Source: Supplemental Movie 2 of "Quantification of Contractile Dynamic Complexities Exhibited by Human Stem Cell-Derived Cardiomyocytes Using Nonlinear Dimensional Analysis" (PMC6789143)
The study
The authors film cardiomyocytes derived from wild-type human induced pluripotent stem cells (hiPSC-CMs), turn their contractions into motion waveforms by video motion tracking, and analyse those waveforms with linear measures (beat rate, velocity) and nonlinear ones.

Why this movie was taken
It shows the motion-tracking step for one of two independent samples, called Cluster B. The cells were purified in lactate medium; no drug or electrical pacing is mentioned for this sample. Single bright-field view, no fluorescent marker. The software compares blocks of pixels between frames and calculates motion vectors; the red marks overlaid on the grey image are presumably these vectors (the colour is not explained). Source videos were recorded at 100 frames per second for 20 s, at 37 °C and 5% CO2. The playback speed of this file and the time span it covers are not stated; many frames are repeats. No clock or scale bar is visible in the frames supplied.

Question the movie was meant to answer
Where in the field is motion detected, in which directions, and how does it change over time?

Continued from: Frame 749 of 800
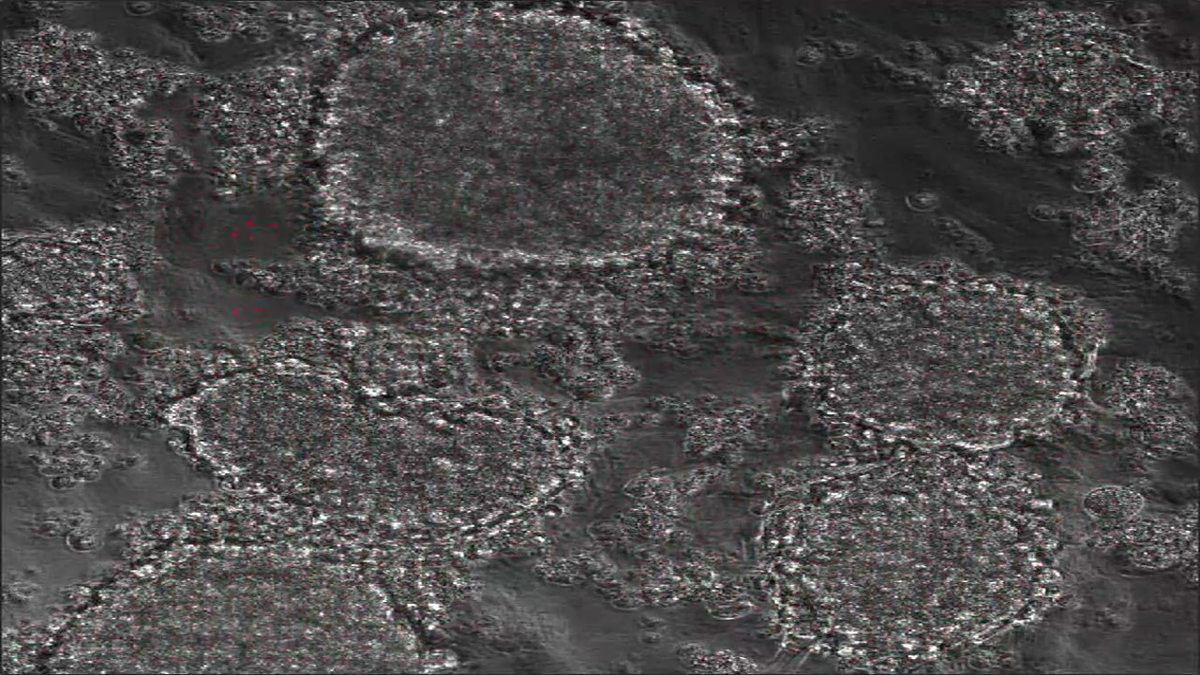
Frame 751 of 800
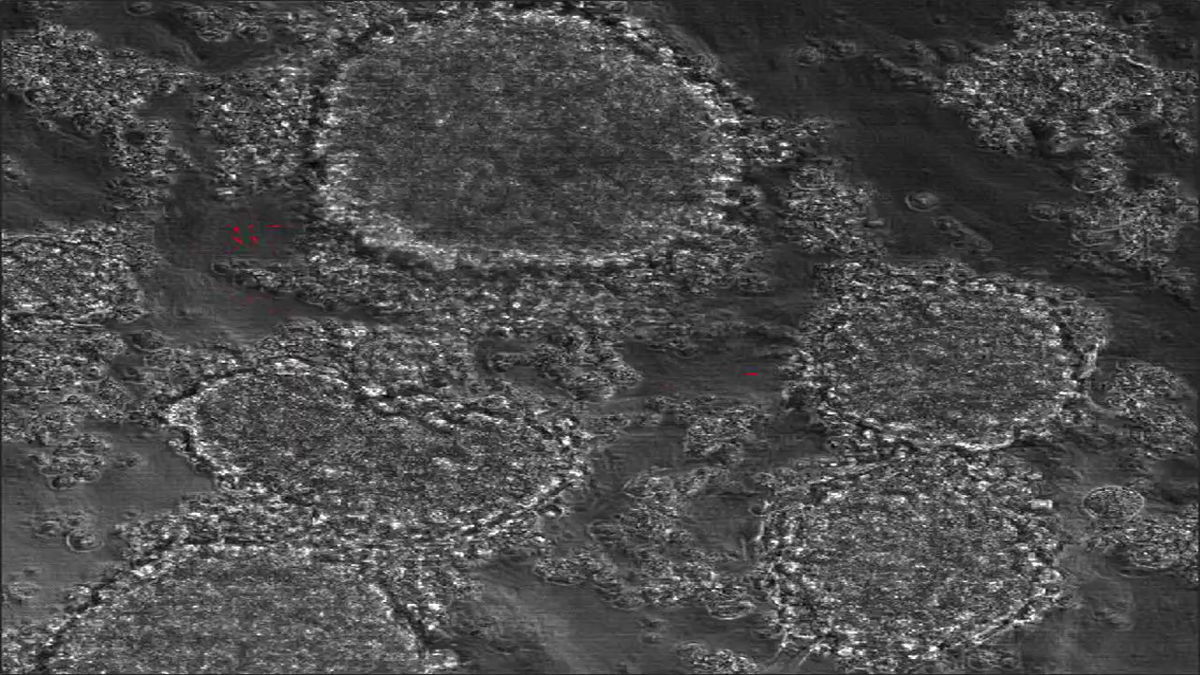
The cardiomyocytes remain in diastole. The rims and interior texture of the right-hand pair and the loose upper-right group keep their positions, so no new shortening has begun over this very short interval. Cytosolic calcium is probably still low, with few myosin heads attached, while any pacemaker drift toward threshold would stay invisible here. If the roughly even beat spacing holds, the next contraction may not arrive before the movie ends.

The faint speckle over the clusters has vanished without any tissue movement, just as it did during the earlier rest. This favours compression residue over real near-zero displacement, so speckle left after a bout is poor evidence of slow lengthening.

A vector has appeared in the thin area between the central and right-hand clusters. Similar marks there earlier faded without a beat, and both neighbours are still, so it is probably noise, like the flickering vectors beside the largest cluster.

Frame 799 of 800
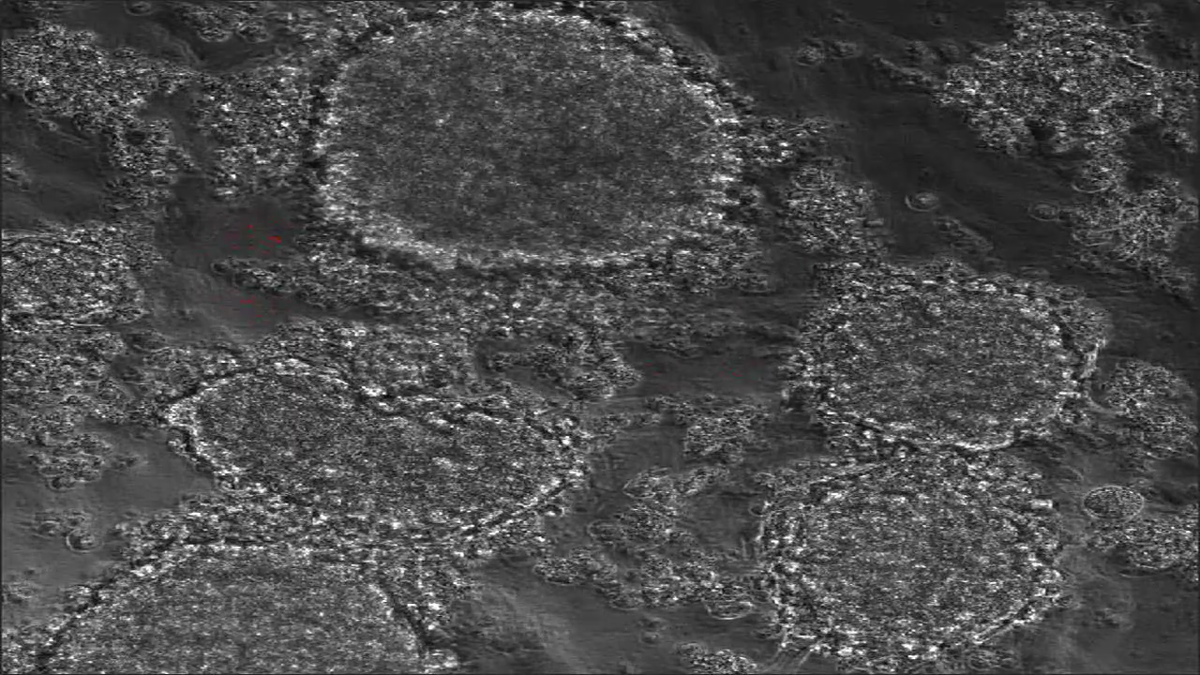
The cardiomyocytes stay in diastole to the end of the movie, with no fifth beat: every cluster rim and the loose upper-right group, which moved first in each beat, hold still. Calcium is probably low and few myosin heads are attached, while pacemaker drift toward threshold may continue unseen. At the earlier spacing, roughly 177 file frames, the next beat would fall just after the movie ends, so this silence fits a regular pacemaker without really testing it.

The marks between the central and right-hand clusters came and went without any contraction following, so they are not an early sign of a beat. The vectors beside the largest cluster kept changing direction, as noise would.

Across four beats, the separate groups shortened in the same order and shared each rest, which supports a linked network. Each mass also lost projected area, so passive tugging alone is unlikely to explain their motion. Calcium or voltage imaging would still be needed to tell electrical conduction from contraction triggered by mechanical pull, and to find the pacemaker.

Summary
These stem cell-derived cardiomyocytes form dense clusters that beat without pacing. Pacemaker depolarisation probably triggers calcium release, sarcomeres shorten, and the clusters recoil as calcium is removed; only displacement is measured here.

Times are file frames, because the playback speed is unknown. The culture rested at frame 1, then beat four times, with tissue first moving near frames 103, 280, 457 and 635. The intervals, about 177 frames, hardly vary, and the tissue followed nearly the same paths each time.

Each beat has two bouts of motion. In the first, every cluster draws in, losing about 3% of projected area in the lower-right cluster, 2% in its upper neighbour and the upper-right group, and 1 to 1.5% in the rest. The tissue then holds short (around 135, 495, 675), and the second bout retraces the first in reverse. Recoil is uneven: the upper-right group re-expands first, the right-hand pair overshoots its resting size, and the bottom-left cluster is carried toward the right before swinging back. The culture is back at rest at 251 and 799, so each cycle is largely reversible.

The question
The movie answers this well once tissue texture is read alongside the vectors. Location: motion is strongest in the lower-left part of the lower-right cluster and on the outer side of the cluster above, and reaches all the other clusters and the upper-right group. The right-hand pair's junction also moves, sliding sideways. Direction: mainly inward in the first bout and back outward in the second, with sideways shifts that differ between clusters. Timing: paired bouts alternate with longer shared rests, without a true rate. Vector length is a poor guide at some moments: it jumped at 509 and collapsed by 513 while tissue speed changed little. Vectors in the smooth patches beside the largest cluster are mainly noise.

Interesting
The loose upper-right group shortened first in all four beats and re-expanded first. It could lie near a pacemaker, or have a short delay between excitation and contraction; in other hiPSC-cardiomyocyte sheets the mechanical order did not follow the electrical one (PMC7511828). Confidence is high for the order and low for its cause. Voltage imaging would map activation; silencing this group with light would test its role.

Each cluster shrinks in area, so most probably contract actively rather than being dragged. Synchrony still need not be electrical: human cardiac spheroids without direct contact can beat together through a shared mechanical load (PMC8313529). Blocking gap junctions, or cutting the bridges, while imaging calcium would separate the two.

The bottom-left cluster moves further while others relax and returns late in every beat, after most of its area has recovered. This favours network pull and viscoelastic return over slow calcium removal, with moderate confidence, since part of the cluster lies outside the view. Isolating it should abolish the tail if so.

